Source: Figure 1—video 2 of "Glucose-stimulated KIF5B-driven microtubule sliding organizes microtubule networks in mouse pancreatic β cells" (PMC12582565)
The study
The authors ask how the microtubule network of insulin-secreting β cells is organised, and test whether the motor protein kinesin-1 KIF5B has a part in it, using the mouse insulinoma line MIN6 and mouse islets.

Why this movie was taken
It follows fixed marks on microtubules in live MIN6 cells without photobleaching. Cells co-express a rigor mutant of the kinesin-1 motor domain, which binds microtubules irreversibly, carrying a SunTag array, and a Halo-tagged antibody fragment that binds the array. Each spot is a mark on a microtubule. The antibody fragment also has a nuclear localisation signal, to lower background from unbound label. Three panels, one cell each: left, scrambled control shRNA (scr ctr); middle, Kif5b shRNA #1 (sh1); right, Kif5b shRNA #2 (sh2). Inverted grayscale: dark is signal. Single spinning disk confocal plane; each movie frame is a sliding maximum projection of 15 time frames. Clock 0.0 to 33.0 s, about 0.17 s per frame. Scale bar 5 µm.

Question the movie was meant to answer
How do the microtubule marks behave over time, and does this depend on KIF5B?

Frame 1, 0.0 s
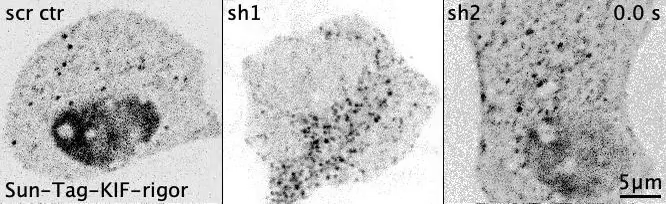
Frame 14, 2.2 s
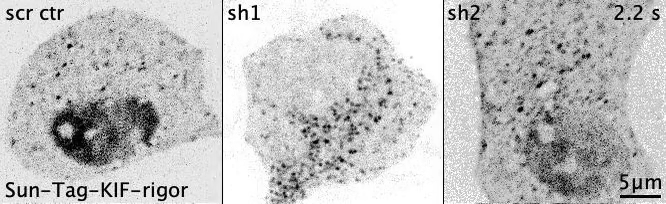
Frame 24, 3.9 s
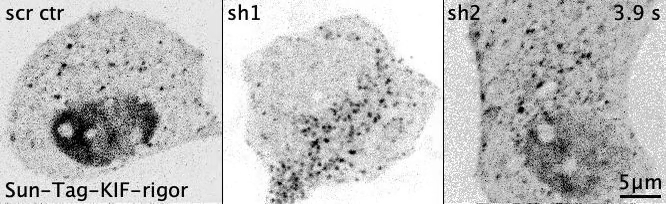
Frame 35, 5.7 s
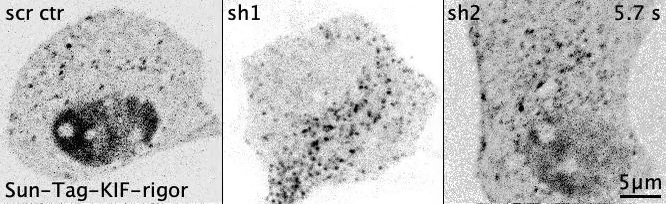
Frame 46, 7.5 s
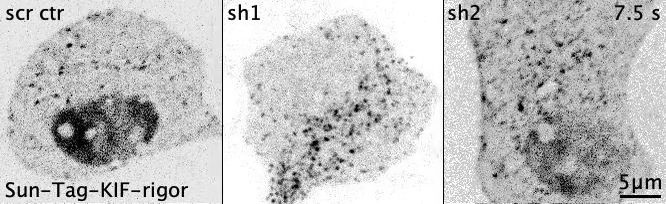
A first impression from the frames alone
Control microtubule marks keep changing places, while marks in both KIF5B-depleted cells largely keep their layout. Seen: control marks appear, vanish and sometimes shift while others beside them stay put. The sh1 band and the main sh2 groups remain recognisable to the end. In my notes, 27% of control marks followed for 10 s shifted by more than 0.5 µm, against 5% in each depleted cell. Established: a rigor motor cannot walk, so a travelling mark reports movement of its filament, and kinesin-1 slides microtubules in other cells. Inference: KIF5B moves a subset of microtubules in this β-cell line. Two independent hairpins giving the same result is the strongest point. One cell per condition is the weakest.

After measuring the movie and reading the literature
Microtubules shift less when KIF5B is depleted
In this movie, marks fixed to microtubules shift and reshuffle more in one control insulin-secreting cell than in one cell depleted of the motor KIF5B with a first hairpin, and somewhat more than in one depleted with a second; the source paper already plots this result.

Microtubules in insulin-secreting cells are not fixed rails. In the one control cell here, marks bound to microtubules shift and reshuffle within seconds; in one cell depleted of KIF5B with hairpin 1 they do so far less. With hairpin 2 the reduction is smaller and depends on the measure. The movie was published to show this, so the finding is not new.

The limits come first. There is one cell per condition. Control exceeds hairpin 1 in 9 of 9 track-permutation tests, but exceeds hairpin 2 in only 5 of 9; over 5 s at one threshold the shares moving more than 0.3 µm are 30% and 29%. By 30 s, marks with hairpin 2 hold position hardly better than control marks. The first reader's strongest point, that two hairpins give the same result, is therefore weak in this movie.

What survives: in 10 s, 18 of 79 control windows shift more than 0.5 µm, against 16 of 246 and 21 of 180, and the pattern of marks decays faster in the control. There is no drift. Degrading the depleted panels does not remove the gap, simulated static marks never move that far, and simulated movers are recovered but under-counted by about a third.

That KIF5B is the cause, and that filaments slide lengthwise, cannot be tested here. Neighbouring marks barely co-move, and no tubulin is shown. The depleted cells also carry more marks, and heavy rigor-kinesin load can itself change microtubules.

The paper supplies the rest. It tracks 6, 5 and 7 cells: the motile share falls from about 35% to 27-28%, a modest effect with overlapping cells. A photobleaching assay without the rigor probe agrees: filament-covered area outside the belt rises from 1.9 to 12.7% in control and from 1.0 to 2.8% with hairpin 1. The wild-type tail stops displacement, and a tail-linked motor restores it (1.3 to 5.4%), while a mutant tail with motor does not (0.6 to 0.9%). I could not confirm by measurement that the mutant tail alone spares sliding: that panel did not rise, and the claim rests on the paper's own plot.

Kinesin-1 sliding was known in fly cells, and reported for mammalian cells in work cited there; rigor-kinesin marks have shown sliding in U2OS cells. Motion left after depletion remains open, but incomplete depletion, buckling or thermal motion could explain it. I score the finding low: sound in direction, already reported and plotted.

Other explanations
(1) Cell-to-cell variation: about 20% as enough to explain control v sh2 here; published single cells overlap (Fig. 1K, read from the plot: control ~31-43%, sh1 ~22-33%, sh2 ~25-33% motile). (2) Probe load: depleted cells show more marks (167 and 161 per frame against 111), and heavy rigor load raises acetylation and bundles microtubules; about 15% as a contributor to the size. Against: the probe-free photobleaching assay agrees. (3) Loss of focal plane or mark turnover: not excluded for vanishing marks (single plane; control cytoplasm coarse pattern r = 0.72 at 10 s against 0.92 and 0.84, which motion or turnover could give); does not explain tracked shifts; ~5%. (4) Tracking noise or contrast: <3%. (5) Indirect effect of KIF5B loss on network or cargo traffic: possible in part; tail-mutant data favour direct sliding.

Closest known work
Nearest: PMC12582565 (opened), the source paper itself: same finding, same cells, statistics over more cells; nothing is left as new. PMC9998657 (opened, passages): rigor kinesin-1 marks show microtubule sliding at ~0.7 µm/s in U2OS; differs in cell type, and the sliding result read there has no KIF5B depletion. PMC4739764 (opened, passages): kinesin-1 sliding through the heavy-chain C-terminal site in Drosophila neurons and S2 cells. PMC4736040 (opened, passages): cites Jolly et al. 2010 for heavy-chain-dependent sliding in mammalian and Drosophila cells; Jolly 2010 not opened. PMC11549326 (not opened, search abstract only): KIF5B knockout beta cells, calcium-channel mechanism.

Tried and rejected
Rejected as explanations: drift; lower control contrast; detection noise and maximum projection; crowding (isolated marks); bulk flow (no correlation beyond 4 µm); focus change of the control nucleus. Failed measurements: first belt-line finding missed the sh2 photobleaching panel and was redone; that panel's low contrast makes its rise (0.02 to 0.27%) uninformative. The tail-mutant panel of fig3-video1 already has 13% filament-like area outside the belt at the first post-bleach frame and falls to 10%, so it does not support sparing by measurement; displaced filaments there were seen only by eye. Streaming of sh2 marks together was tested and not found. The reader's claim that both hairpins give the same result was tested and not upheld for short windows.

